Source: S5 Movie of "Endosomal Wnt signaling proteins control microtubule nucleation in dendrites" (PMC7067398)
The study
The authors image sensory (dendritic arborization) neurons in the body wall of living, whole-mounted Drosophila larvae, and ask how microtubule nucleation is organised in dendrites and which proteins and organelles are involved.

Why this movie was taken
It is one of several two-colour movies pairing a microtubule marker with an endosome marker at dendrite branch points. The printed label reads "Eb1-TagRFPT Rab5-YFP". Red is UAS-EB1-TagRFPT, expressed in the neuron; EB1 binds growing microtubule plus ends, which can appear as moving "comets", and it also fills the dendrite diffusely. This marker is described as very dim. Green is EYFP-Rab5, an early endosome marker, with EYFP inserted at the start codon of the genomic Rab5 gene, so it is not limited to the neuron. No injury or knockdown is stated. Single panel, Zeiss LSM800 confocal, one frame per second; the printed clock runs from 0 to 92 s. No scale is given. Any arrows were added by the authors.

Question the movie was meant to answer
How do EB1 comets and Rab5-labelled endosomes behave relative to each other at a dendrite branch point?

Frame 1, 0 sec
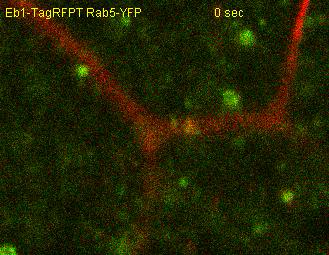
A sensory neuron's dendrite runs through the larval body wall and divides here, and its branches are supported by microtubules that keep growing and shrinking. EB1 rides on growing plus ends and lets go when growth stops, so a moving comet reports polymerisation and its direction; unbound EB1 fills the cytoplasm. In other work on these neurons, mature dendrites have mostly minus-end-out microtubules, so most comets run toward the cell body, and new microtubules must be nucleated locally, far from any centrosome. Rab5 marks early endosomes, which sort newly internalised membrane. The experiment asks whether comets start at, pass or ignore endosomes lodged at branch points.

At the start, EB1 is mostly diffuse, outlining a branch junction joined by a short stretch of dendrite to a second bend or junction. One process leaving the first junction is faint, probably because it dips out of focus. No comet can be identified from one frame, and the brighter EB1 in the thin distal stretch may simply reflect focus. A Rab5 patch overlaps the dendrite just beside the first junction, making it the best candidate for a neuronal endosome. Most other Rab5 spots lie off the dendrite, presumably in neighbouring cells such as epidermis, since Rab5 is tagged in every tissue.

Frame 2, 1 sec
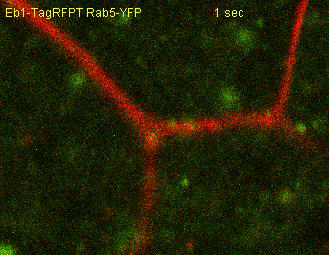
The dendrite has probably changed little in this second. EB1 signal rises along every branch at once while most off-dendrite Rab5 spots blur and dim, which fits a focus shift better than new EB1 binding, since polymerisation would brighten discrete, moving points. The shift supports two earlier guesses: the faint process at the first junction was out of focus and is now continuous, and many of the large Rab5 spots sit at a different depth from the dendrite, as expected for endosomes in neighbouring tissue.

Rab5 signal persists in the connecting stretch beside the first junction, now as small spots within the dendrite's outline, and a weaker patch lies in the junction itself. These are probably early endosomes in the neuron, though overlap alone cannot prove it. A faint process leaves the second bend, so that too is probably a branch point. EB1 is locally brighter in the connecting stretch and at this second junction; either could be a comet, but neither has yet been seen to move.

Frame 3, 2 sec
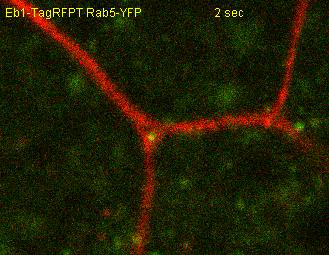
An early endosome probably sits inside the first branch junction: the weak Rab5 patch there has resolved into one compact spot, within the angle between the connecting stretch and the process that was faint at the start. The dendrite's edges sharpen as the spot does, while off-dendrite Rab5 spots fade further, so the focal plane has most likely settled on the neuron, revealing an endosome already present rather than one just arriving or forming.

The small Rab5 spots in the connecting stretch have nearly vanished, even though the dendrite there is sharper. That weakens my earlier reading of them as neuronal endosomes; they may lie in tissue at another depth, though rapid movement within the dendrite is possible. The junction spot is now the better candidate.

EB1 remains locally bright in the connecting stretch and at the second junction, but neither patch advances clearly, and no comet emerges from the endosome, so nucleation there remains untested.

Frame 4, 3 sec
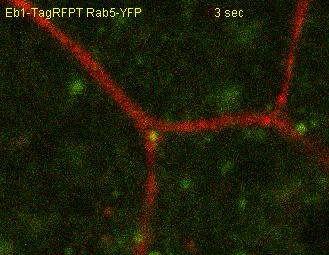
Two microtubule plus ends may be growing at the second junction. EB1 has sharpened into one compact spot in the junction and another just inside the thin branch leaving it. The rest of the dendrite dims over the same second, so a general focus or brightness change does not easily explain these spots. The junction spot lies almost where EB1 was already bright, and the branch spot has only just become distinct. Neither has a direction yet, so both remain candidate comets, and noise in this dim marker could still produce them.

At the first junction, the Rab5 spot persists and shifts only slightly, about as much as the nearby dendrite. That supports an early endosome held at the branch point rather than one being hauled along microtubules, though one second is too short to call it anchored. No distinct EB1 spot leaves it. The candidate plus ends lie at the other junction, where no comparable Rab5 spot overlaps them, so nothing yet links their growth to an endosome.

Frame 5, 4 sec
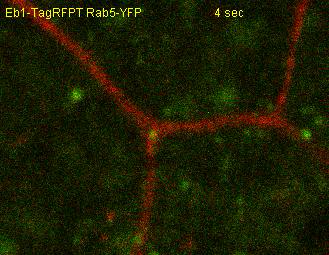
The neuron is probably growing a microtubule from the second junction toward the first. EB1's compact spot in the second junction now lies slightly inside the connecting stretch, a step of nearly half a dendrite width while the junction hardly moves. A single step in so dim a marker could still be noise, but it supports a plus end rather than a focus change. The EB1 spot at the base of the thin branch is weaker and stays in place, so it has no direction yet.

The Rab5 endosome at the first junction stays put while two bright Rab5 spots elsewhere, one off the dendrite and one beside the faint process leaving the second junction, shift by about a spot's width. The dendrite hardly moves, so whatever displaces them, either transport or sliding of adjacent tissue, does not carry the junction spot along. This fits an endosome retained within the neuron. The spot beside the faint process moves outward roughly parallel to it, but whether it lies inside is unclear. No EB1 spot emerges from the retained endosome.

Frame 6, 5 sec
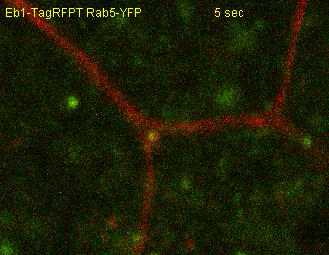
The neuron probably keeps extending the same microtubule toward the first junction. EB1 is again compact, now in the connecting stretch just before the second junction and slightly farther inward than a second ago. Several small steps in one direction are hard to explain by noise, although the total travel is still less than a dendrite width. The EB1 spot at the base of the thin branch persists without moving.

The body wall also shifts slightly: the long, thicker branch slides sideways toward the bright off-dendrite Rab5 spot. That spot moves in a similar direction but about four times as far, so shared tissue motion cannot account for it; transport, or independent sliding of a neighbouring cell, is likelier.

The early endosome at the first junction stays in the base of the same process, again consistent with retention. The Rab5 spot near the second junction shifts sideways and now overlaps the faint process, but it is dimmer, so whether it belongs to the neuron remains open. No EB1 comet leaves the retained endosome.

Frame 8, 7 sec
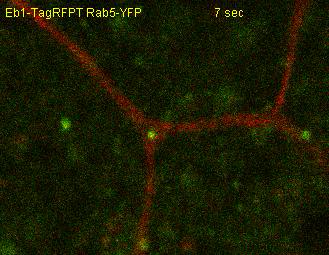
The neuron extends a microtubule along the connecting stretch toward the first junction, by about two thirds of a dendrite width in these two seconds. The EB1 patch stays broad, but its brightest part continues the inward steps of the previous seconds while the dendrite hardly drifts, so a growing plus end is now the best reading. EB1 at the base of the thin branch persists in place, without a direction.

The neuron keeps its early endosome parked at the first branch junction. The junction spot holds its place in the base of the same process and becomes more compact and brighter, probably through better focus. The off-dendrite Rab5 spot, nearly still at first, then jumps several of its own widths in one second while the nearby junction barely moves, which fits transport or independent sliding in a neighbouring cell.

Two other Rab5 spots now overlap dendrite: one lies on the faint process at the second junction, and one has become distinct far down the process below the retained endosome, drifting slightly outward. Both may be neuronal, but overlap does not prove it. No comet leaves the retained endosome.

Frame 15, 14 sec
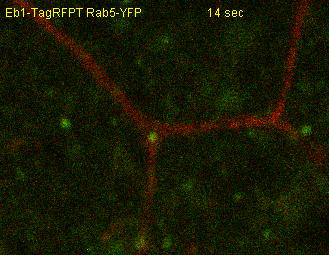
The neuron carries two growing plus ends toward the first junction's side of the arbor. In the connecting stretch, EB1's patch broadens and flickers, but its leading part keeps moving inward, by more than a dendrite width in seven seconds. In the thin branch, the EB1 spot that had waited near the base moves down it and enters the second junction by 13 to 14 seconds. Neither displacement is shared by the dendrite, so both are probably comets, growing in the same direction along the arbor.

The early endosome stays lodged at the first branch junction for these seven seconds: the Rab5 spot remains in the base of the same process, moving no more than the dendrite around it. This is the strongest evidence so far for retention, though what holds it is unknown.

The other bright Rab5 spots mostly jitter in place, including the off-dendrite one that jumped earlier, so sustained transport there now looks unlikely. The Rab5 spot near the second junction now lies beside the faint process rather than on it, which weakens the case that it is neuronal. No comet leaves the endosome.

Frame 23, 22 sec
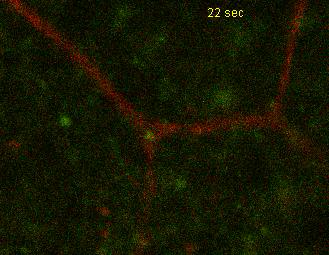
The neuron now grows two microtubules toward each other in the connecting stretch. The comet coming from the second junction continues inward, covering between two and three dendrite widths in these eight seconds, far more than the dendrite drifts. It approaches the junction endosome, so it cannot have started there.

A second plus end appears near the endosome. At 18 seconds EB1 shows nothing compact at this end of the stretch; at 19 seconds a spot lies at the junction's mouth, little more than one dendrite width from the Rab5 spot, and by 22 seconds it has moved outward by most of a width. The dendrite is in focus, the inward comet is still far away, and no other EB1 spot is seen entering the junction. This makes it a good candidate for a microtubule nucleated at or near the endosome, but the gap when it is first seen leaves its exact origin open.

The endosome stays in the junction, shifting with the dendrite and dimming at the end, probably through focus. The Rab5 spot beside the second junction's faint process disappears by 17 seconds, by moving or leaving focus. A weaker one then persists against the base of the thin branch; whether it is neuronal is uncertain.

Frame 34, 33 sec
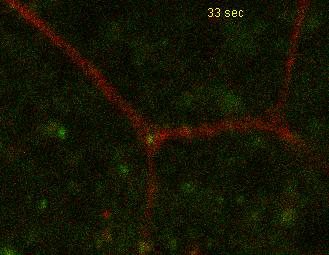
Two oppositely directed plus ends most likely pass each other in the neuron's connecting stretch. The inward and outward EB1 patches close on one another, overlap as one bright patch from about 25 to 30 seconds, and separate again by 33 seconds. One then lies at the mouth of the junction beside the Rab5 endosome, the other about two dendrite widths farther out. EB1 marks growing ends, which do not simply turn back, so crossing explains this better than two ends rebounding; replacement by new ends cannot be excluded. The apparent stall is the overlap. The inward comet reaches the endosome's neighbourhood from outside, so it shows an encounter, not nucleation.

The endosome holds its place and sharpens again, so its dimming was focus rather than departure.

Another candidate plus end appears late, in the process beyond the second junction, where EB1 brightens and seems to shift inward. Improved focus on this process could also contribute. The weak Rab5 spot against the thin branch is lost, so it was not stably retained in view.

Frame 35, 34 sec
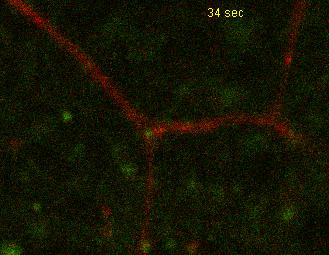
Both plus ends in the neuron's connecting stretch hold nearly still for this second. The whole junction shifts sideways, and the Rab5 spot and the EB1 patch at the mouth of the stretch move with it, keeping nearly the same gap. The endosome is thus again held in the dendrite through a tissue shift. The patch beside it is the inward comet, now at the junction; the patch farther back lies on the path of the outward comet that started near the endosome.

EB1 also condenses into a compact spot partway along the thin branch, where signal was already slightly raised. This is a new candidate plus end, far from the endosome and with no obvious Rab5 spot beside it, but it has no direction yet.

The bright off-dendrite Rab5 spot moves much further than the junction, so it probably belongs to tissue or a cell moving independently.

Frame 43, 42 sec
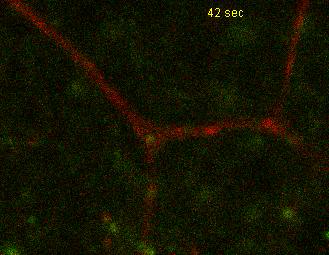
The neuron extends one microtubule away from the endosome while another pauses beside it. The outward comet, which arose near the endosome, advances about two dendrite widths along the connecting stretch and sharpens into a compact spot by 42 seconds; the junction endosome barely shifts, so drift cannot explain it. The inward comet enters the first junction by about 36 seconds. EB1 stays bright there for roughly five seconds, then shows at the base of the thicker branch by 42, as if the plus end had paused and begun to turn into that branch. Some Rab5 signal spills into the EB1 channel, so brightness exactly on the endosome is a weaker guide than its movement.

The comet in the process beyond the second junction moves inward and brightens in that junction by 42 seconds, upgrading the earlier candidate. The thin-branch spot hardly outruns local tissue drift, so growth there is doubtful.

The endosome stays in its junction, dimming somewhat at the end. A Rab5 spot overlapping EB1 becomes clearer partway down the process below; whether it is neuronal is uncertain.

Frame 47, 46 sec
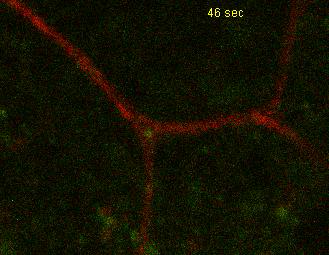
The neuron grows a microtubule from the first junction into the thicker branch. EB1 gathers at the base of this branch and moves about two of the branch's widths away from the Rab5 endosome by 46 seconds, while the endosome hardly shifts. An inward comet entered this junction about ten seconds earlier and EB1 lingered there, so this is most likely the same plus end continuing after a short pause, rather than a new one born at the endosome; the turn itself is not fully resolved. In other work, growing ends are steered at these branch points, which helps keep dendrites minus-end-out (PMC5940173).

The outward comet in the connecting stretch probably keeps growing: its EB1 broadens but advances toward the second junction while the dendrite drifts the other way. EB1 in the second junction smears out and makes no inward progress during these seconds, so the plus end that entered it has paused or its signal is blurred.

The endosome stays at the branch point, moving with the tissue. The Rab5 spot down the lower process fades, so its link to the neuron stays uncertain.

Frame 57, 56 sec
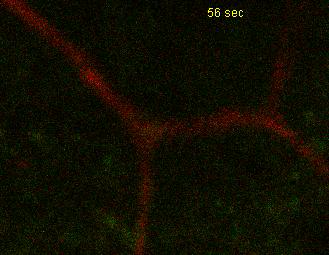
The neuron is extending a microtubule through the thicker branch, the clearest polymerisation event so far. The comet moves steadily away from the first junction, covering four to five of the branch's widths between 46 and 56 seconds, while the junction barely moves. If this branch leads to the cell body, as its calibre suggests, the comet fits the mostly minus-end-out polarity of these dendrites. Since it continues an end that came in through the connecting stretch, it is not good evidence for nucleation at the endosome.

Two more ends grow in the same sense. From about 47 seconds EB1 leaves the second junction and moves inward along the connecting stretch by more than two dendrite widths; from about 53 seconds an EB1 patch partway along the thin branch begins to move toward the second junction. The outward comet dims by about 48 seconds, roughly midway, so it stopped growing or left view before reaching that junction.

The Rab5 endosome stays at the branch point through 53 seconds as the comet recedes, so the growing end does not carry it along. The authors' arrow singles it out from 48 to 52 seconds, but no second comet clearly emerges then. The endosome fades as the junction blurs, probably through focus loss.

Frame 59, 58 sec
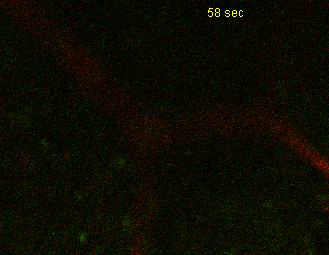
The larval body wall has probably moved in depth, carrying most of the dendrite out of focus by 58 seconds. The neuron itself need not have changed: EB1 signal blurs and fades along the thicker branch, the connecting stretch and both remaining processes at once, while only one branch beyond the second junction stays sharp. Loss of microtubules or EB1 would hardly take one second and spare one branch; a tilting dendrite explains the pattern better. A different set of off-dendrite Rab5 spots coming into view also fits. The EB1 brightness in the spared branch therefore cannot be read as a comet.

At 57 seconds the dendrite is still sharp, and a weak Rab5 signal reappears in the first junction. This supports focus loss over departure of the endosome, although it disappears again at 58. The thicker-branch comet broadens at 57 without clearly advancing, then cannot be followed, so whether its microtubule stopped growing is unknown.

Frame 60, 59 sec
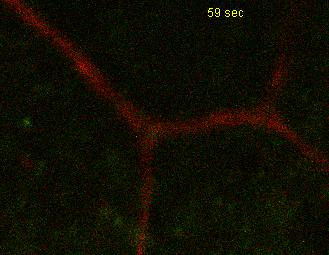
The neuron's dendrite is intact and back in the focal plane. EB1 again outlines the thicker branch, the connecting stretch and the other processes within one second, far too fast for microtubules to be lost and rebuilt, which confirms that the body wall moved in depth and came back.

The thicker branch still holds one compact EB1 patch, well away from the first junction, with dimmer dendrite between them. It is probably the comet I had been following, still carrying EB1 and so still growing. It lies where that comet's speed would put it, although the focus jump interrupts the track.

A faint Rab5 haze lies in the first junction again, weakly supporting an endosome retained there rather than lost. It is too diffuse to be sure. EB1 is also raised in the outer half of the connecting stretch and in the thin branch; both patches lie on the inward paths followed before the focus loss, so these two plus ends are probably still growing. No new comet visibly leaves the endosome.

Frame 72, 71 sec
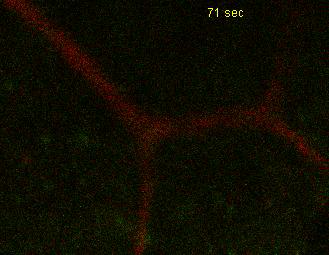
The neuron keeps three plus ends growing in the same sense. In the thicker branch the comet moves away from the first junction from 59 to about 69 seconds, more slowly than before, then hardly advances as the dendrite blurs. In the connecting stretch a comet continues inward by more than one dendrite width, still several widths from the endosome at 71. In the thin branch a clear comet moves toward the second junction.

A separate EB1 patch appears beside the endosome, at the mouth of the connecting stretch, at about 68 to 69 seconds. The inward comet is still far out and no comet is seen arriving from another branch, so this may be a newly started plus end. The blur at 69 to 71 seconds hides its edges, so origin and direction are not resolved.

The Rab5 endosome reappears as a compact spot in the first junction, clearest at 63 to 65 seconds, so the earlier loss was defocus. It sits about half a dendrite width nearer the connecting stretch than before; slight movement within the junction, or tilt, could explain this. Its fading by 71 seconds accompanies the junction's blurring. EB1's spot beyond the second junction at 71 seconds may only reflect better focus there.

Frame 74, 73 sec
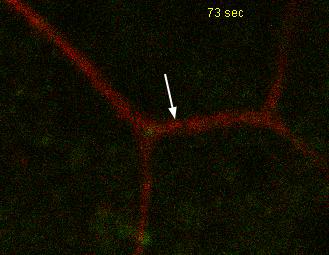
The neuron is probably starting a new microtubule from beside its junction endosome. As the dendrite returns to focus at 72 seconds, EB1 forms a bright streak running from the edge of the Rab5 spot into the connecting stretch. By 73 seconds its bright outer end persists, while EB1 nearer the endosome dims. The authors' arrow marks this patch and steps outward with it. Since 69 seconds the patch's leading end has gained about a dendrite width on the endosome, as expected of a plus end leaving it. Focus hid any birth, so an older end that had paused there remains possible, although none was seen to arrive. If the thicker branch leads to the cell body, this end grows away from it, against the usual polarity.

A second EB1 patch lies farther out in the same stretch: the inward comet, closing on it. In the thin branch another comet continues down toward the second junction.

The Rab5 spot sharpens in the same junction, again supporting retention. EB1 beyond the second junction fades as focus shifts, so that spot was probably not a comet. The thicker-branch comet is only a faint patch now, with no further advance.

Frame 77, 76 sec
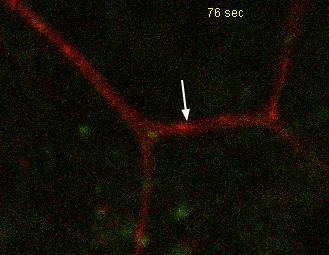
Two oppositely growing plus ends meet in the neuron's connecting stretch. The arrowed comet extends outward from near the junction endosome, gaining more than half a dendrite width, while the comet from the second junction keeps coming inward. At 74 seconds two EB1 patches are still separate; at 75 they form one bright streak, and at 76 a single compact, brighter patch, as expected when two ends overlap. Better focus adds to the brightness. The Rab5 endosome stays in the junction and becomes more compact, so the arrowed end has left it behind. Nucleation at the endosome fits, but the birth remains unseen.

In the thin branch a comet moves down to the base at the second junction, where EB1 becomes concentrated from 75 seconds. It had been approaching along the branch, so this is growth toward the junction rather than a focus effect alone.

EB1 persists as a patch well along the thicker branch, close to where the earlier comet slowed. It is probably the same plus end, barely growing.

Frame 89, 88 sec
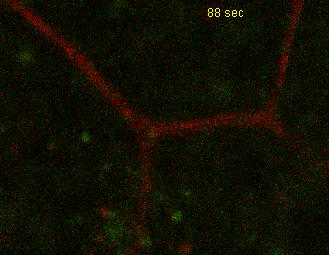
The two plus ends in the neuron's connecting stretch most likely pass each other. The merged EB1 patch splits by 80 seconds. Its brighter part lies more than one dendrite width nearer the Rab5 endosome, continuing the comet from the second junction; a weaker part lies most of a width farther out, continuing the arrowed comet that left the endosome. EB1 does not normally mark shrinking ends, so a retreating microtubule is unlikely. The endosome-side start of the outward comet is therefore not contradicted by the brightest signal moving inward. The outward patch stays nearly in place from about 82 seconds and remains faintly visible, so its growth slows or pauses. This is the second such crossing in the stretch.

The endosome remains at the branch point through 87 seconds, then dims at 88 as the junction and lower process dim, probably through focus. The thin-branch comet ends at the second junction by about 80 seconds. A faint EB1 patch in the thicker branch creeps outward briefly at 81 to 84 seconds, then is lost. EB1 condenses partway along the thin branch at 88 seconds, but as that branch sharpens too, it is only a directionless candidate.

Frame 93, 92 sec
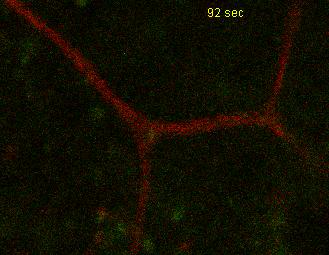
The neuron still holds its early endosome at the first branch junction as the recording ends. The Rab5 spot is compact again at 89 and 90 seconds, in the same place, then softens by 92. The lower process comes back into view over the same seconds, so the dimming at 88 was defocus rather than departure.

EB1 brightens beside the endosome, at the mouth of the connecting stretch, at 90 and 91 seconds, then spreads evenly by 92. An inward comet had been approaching this place, so this is probably its arrival rather than a nucleation event, though the link is faint. In the thin branch, the brightest EB1 lies slightly nearer the second junction by 92. That could be inward growth, but the outer part of this branch blurs as it happens, so it remains a weak candidate.

Over the whole movie, retention of the endosome is well supported. Most plus ends grew from the side branches toward the thicker branch, and the thicker-branch comet was most likely one of these passing through. Two comets, first seen near the endosome at about 19 and 68 seconds, grew the opposite way with no end seen arriving beforehand, so nucleation there is plausible although neither birth was resolved.

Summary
The sensory neuron's dendrite depends on microtubules that keep growing locally, far from the cell body. EB1 marks their growing plus ends, and Rab5 marks early endosomes. By 2 to 5 seconds, as focus settles, one compact Rab5 spot lies at the first branch junction. It reappears there through 92 seconds, moving with the dendrite and shifting by only about half a dendrite width after 53 seconds. Its disappearances coincide with blurring, so the neuron most likely retains the endosome.

EB1 is dim but makes clear tracks. Most ends grow from the side branches toward the thicker branch. One crosses the connecting stretch from about 2 to 36 seconds, lingers at the junction for about five seconds, and most likely continues into the thicker branch from 42 seconds, slowing after about 56 and nearly stalling after 69. Another enters from the process beyond the second junction at about 30 seconds and moves inward along the stretch from 47 to about 83. Two come down the thin branch (to 14 seconds, and from 53 to about 78). Two others grow outward along the stretch from near the endosome, from about 19 to 48 seconds and from about 68 to 82 seconds. Each passes an inward comet (about 25 to 30 and 75 to 79 seconds).

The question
The movie answers this partly. The endosome stays at the branch point while plus ends move independently of it. Inward ends approach it, and one most likely passes through the junction. The thicker-branch comet therefore gives little support for nucleation at the endosome. The two outward comets are better candidates: each is first seen about one dendrite width from the Rab5 spot, with no end seen arriving beforehand. The authors' arrows mark the endosome site (48 to 52 seconds) and the second of these (72 to 77 seconds). The first appears in focus, the second as focus worsens. This is compatible with nucleation at or near the endosome, but neither birth is resolved, an end could arrive out of focus, and one endosome cannot show that the association exceeds chance.

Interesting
1. All the ends growing toward the thicker branch come from other branches, while both opposite ends first appear beside the endosome (19 and 68 seconds). If the thicker branch leads to the cell body, the branch point may start wrong-way ends that soon stop: the first is lost midway along the stretch and the second stalls at about 82 seconds. This would be compatible with mostly minus-end-out polarity. Confidence is moderate for direction and low for origin, with two cases. A brighter EB1 reporter, longer kymographs and reduced γ-tubulin would test it.

2. An inward end reaches the junction at about 36 seconds and a comet enters the thicker branch at 42. Other work shows that growing ends are steered at these branch points (PMC5940173), and the pause may be where this happens. Judged from the thicker branch alone, this comet would look newly nucleated. Confidence is moderate, because the signal in the junction is blurred and some Rab5 signal spills into the EB1 channel. Faster volumetric imaging, or lowering the steering proteins, would test it.

3. The retained endosome stays put while a bright Rab5 spot that starts at the edge of the thicker branch moves several dendrite widths away between 0 and 8 seconds, then jitters in place. The neuron may tether the endosome, while that spot probably belongs to another cell or tissue layer. I am fairly sure of retention, but not of tethering or ownership. A neuron-specific Rab5 label and a membrane marker would settle ownership; perturbing actin, motors or microtubules would test tethering.

